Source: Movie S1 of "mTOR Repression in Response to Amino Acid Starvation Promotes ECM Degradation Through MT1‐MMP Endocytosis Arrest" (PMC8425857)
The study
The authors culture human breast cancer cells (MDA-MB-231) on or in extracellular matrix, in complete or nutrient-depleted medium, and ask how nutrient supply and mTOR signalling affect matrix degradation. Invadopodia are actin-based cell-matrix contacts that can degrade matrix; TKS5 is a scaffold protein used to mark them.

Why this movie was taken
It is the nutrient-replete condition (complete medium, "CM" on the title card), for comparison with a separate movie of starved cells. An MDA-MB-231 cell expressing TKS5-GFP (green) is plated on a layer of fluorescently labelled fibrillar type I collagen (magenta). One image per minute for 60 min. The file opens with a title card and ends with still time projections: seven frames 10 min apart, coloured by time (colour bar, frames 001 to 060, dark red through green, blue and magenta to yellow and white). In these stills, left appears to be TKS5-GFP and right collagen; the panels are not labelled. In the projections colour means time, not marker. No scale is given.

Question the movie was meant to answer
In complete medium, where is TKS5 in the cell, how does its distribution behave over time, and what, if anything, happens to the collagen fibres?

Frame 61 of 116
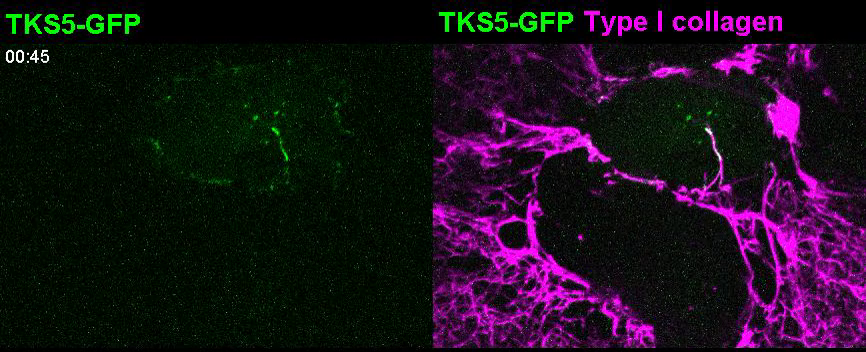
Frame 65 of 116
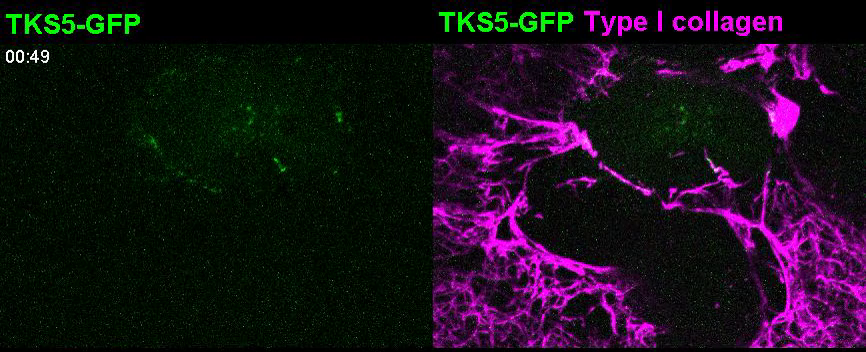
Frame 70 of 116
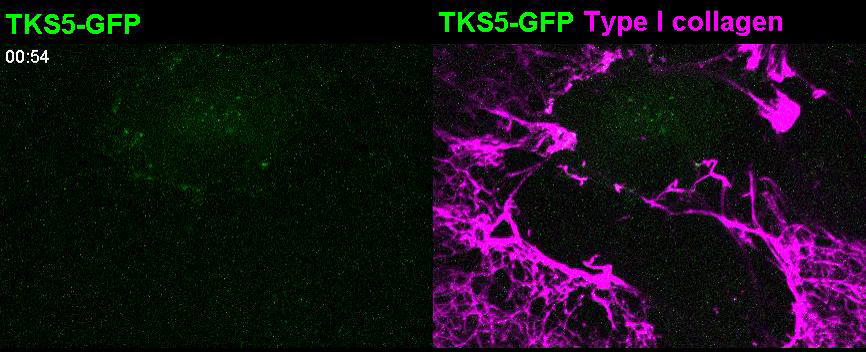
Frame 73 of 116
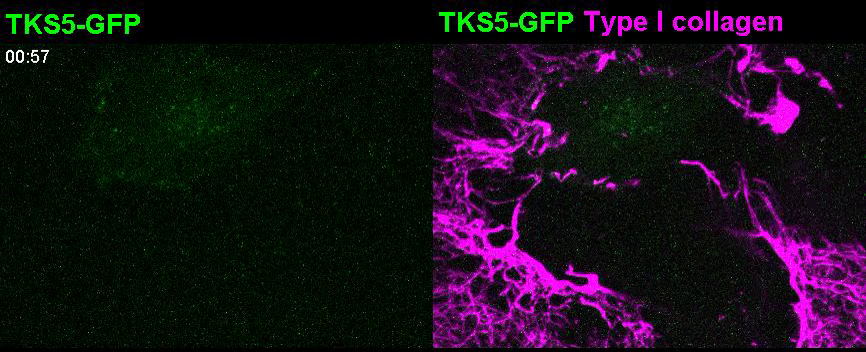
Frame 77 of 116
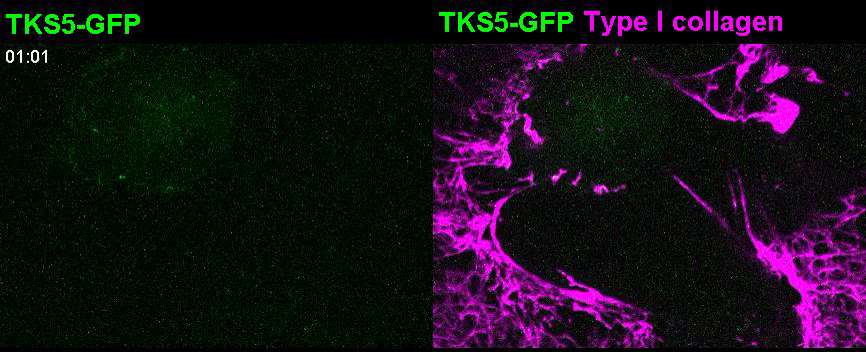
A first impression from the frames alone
The cell reaches dense collagen but does not rebuild its long TKS5 arcs. Seen: at 0-35 min TKS5 forms bright arcs on fibres. From 45 min the front presses on abundant, sharply imaged collagen, yet it carries only weak spots, short bands and a faint arc at 65 min. The diffuse TKS5 pool stays visible. Inference: collagen contact is not sufficient for scaffold assembly, and the cell seems to have switched from a stationary, fibre-pushing state to a migrating one. Loss of fibres under the cell therefore cannot be the whole explanation. Possible causes are altered PI3K/Src or MT1-MMP supply, a different height on the fibres, slow rebuilding, or light stress.

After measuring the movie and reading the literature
New collagen contacts gain, then lose, TKS5
In one fed breast cancer cell the long TKS5 arcs go as the collagen fibres beneath it go; new collagen met at the front does gather short TKS5 bands within minutes, but on two of three followed patches these faded again as the cell sped up, for a reason the movie cannot settle.

Tests that cannot be run come first: there is one fed cell, no second fed movie on collagen, no z-stack, and no marker of adhesion, cleavage or signalling. Cause is therefore untested.

The loss of long TKS5 arcs is real, with bright area falling more than ten-fold by 57 min. Until about 48 min it follows the fibres. Collagen deep under the cell grows brighter in TKS5 as it becomes scarcer, and none is left by 48-54 min. One tracked old fibre doubles its TKS5 excess before it disappears at about 44 min. That argues against bleaching and against general loss of assembly in that period.

The finding says the new front carries only weak spots from 45 min. The pixels say otherwise: 3 of 3 new contacts that I tracked gathered TKS5 within about 2-6 min of meeting the cell. They are short bands, not long arcs, and the rim was always dimmer than the interior, in line with the central invadopodia the paper plots on gelatin.

The late phase is harder. On the collagen tongue TKS5 excess held at about 16.7 to 53 min and fell to 4-6 by 58-63 min, while the tongue still lay under the cell and deeper inside it. This overturns my first account, in which contacts were simply too brief and too peripheral. The other contacts do not make a clean series: the upper-left patch loses TKS5 together with its collagen, and the lower cord does not clearly fade. A fade on persisting collagen is thus 1 of 3.

The edge accelerates over the same minutes, to 6-7 px/min, so a change to a migrating state is a fair candidate, and melanoma cells are known to move more slowly during invadopodia activity. Local cutting or slackening of the tongue is nearly as good, since its collagen also shrinks and rupture with disassembly is published. A change of height remains open: late perinuclear haze, halved in-plane GFP and unsteady collagen sharpness all count for it. The claim that the cell stopped displacing fibres is contradicted: the tongue still moves outward about 50 px while an anchored blob moves 3.

The paper shows this cell at 0 and 20 min and calls its invadopodia dynamic and fibre-pushing; I found no account of the late phase in the text, Fig 1, S1 or S4. The nearest study opened, PMC6814785, already describes arc lifetime, clearance and disassembly. What is left is a single time course on one tongue: a lead, not a result.

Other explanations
1. Switch to a migrating state. For: edge speed rises as TKS5 fades on the tongue; published antagonism in PMC10006204. Against: bands form at 40-53 min while the edge advances at 2-4.5 px/min; the lower cord keeps label during the fast phase. Time, speed and contact age cannot be separated in one cell. 'No longer displacing fibres' is contradicted: the tongue moved about 50 px over 45-61 min against 3 px for the anchored blob. Pulling is not excluded.

2. Local cutting, detachment or slackening of the collagen. For: tongue collagen in the footprint falls from 590 to 113 px over 51-64 min, upper-left collagen disappears, and rupture with invadopodia disassembly is published. Against: at 55-56 min the tongue still has 389-434 px and has already dimmed. No cleavage or tension marker.

3. Height or focus. For: perinuclear haze and puncta appear late; in-plane GFP halves (4.5e5 to 2.2e5 by 60 min); lower-left collagen sharpness was unsteady, 0.276 at 0, 0.12 at 25, 0.24 at 60, 0.157 at 70. Against: collagen and some rim spots stay visible. The group's earlier protocol used 11-plane stacks, but the present paper's live-collagen method was not found in the passages read. Needs z-stacks; cannot be run.

4. Bleaching or light stress. Against bleaching: old fibre TKS5 rises to 40 min, diffuse signal flat from 30, the starved cell does not dim (settings may differ). Light stress untested.

5. PI3K, Src or MT1-MMP supply: untested, no reporter.

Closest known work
Nearest: PMC6814785 (opened, passages). Same cell line, marker and collagen layer: arc lifetime about 41 min, elongation 0.15 um/min, expansion, rupture with disassembly, clearance under the cell and bundling at the edge. Differs: the passages read do not follow TKS5 on new collagen while the cell migrates.

PMC10006204 (opened, passages): A375 melanoma on gelatin moves at 0.232, 0.180 and 0.222 um/min before, during and after invadopodia activity. Same antagonism; other cells, matrix and marker. It cites Pourfarhangi 2018 for breast carcinoma, not found in search and not read.

PMC7480108 (opened, passages): TKS5/FGD1 invadopodia clear collagen from the cell body; nothing there on this late phase.

Left as new: only the time course of TKS5 on one collagen tongue, gained and then lost in about 10 min while still under the cell.

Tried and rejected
Slow growth or short dwell as the late cause, held in my first version, is rejected for the tongue. 'The cell stops displacing fibres' is rejected. Whole-footprint TKS5 per collagen mixes rim and interior, so depth bins were used. Optical flow of front collagen was too noisy. The k=7 mask loses the dim late cell. The front zone in a check includes interior arcs before about 30 min, so its early values are not used. Misregistration (best shift 0) and consecutive duplicate frames excluded. Tracks use changing texture; the lower-cord match falls to 0.46 at 60 min and its later values are weak.

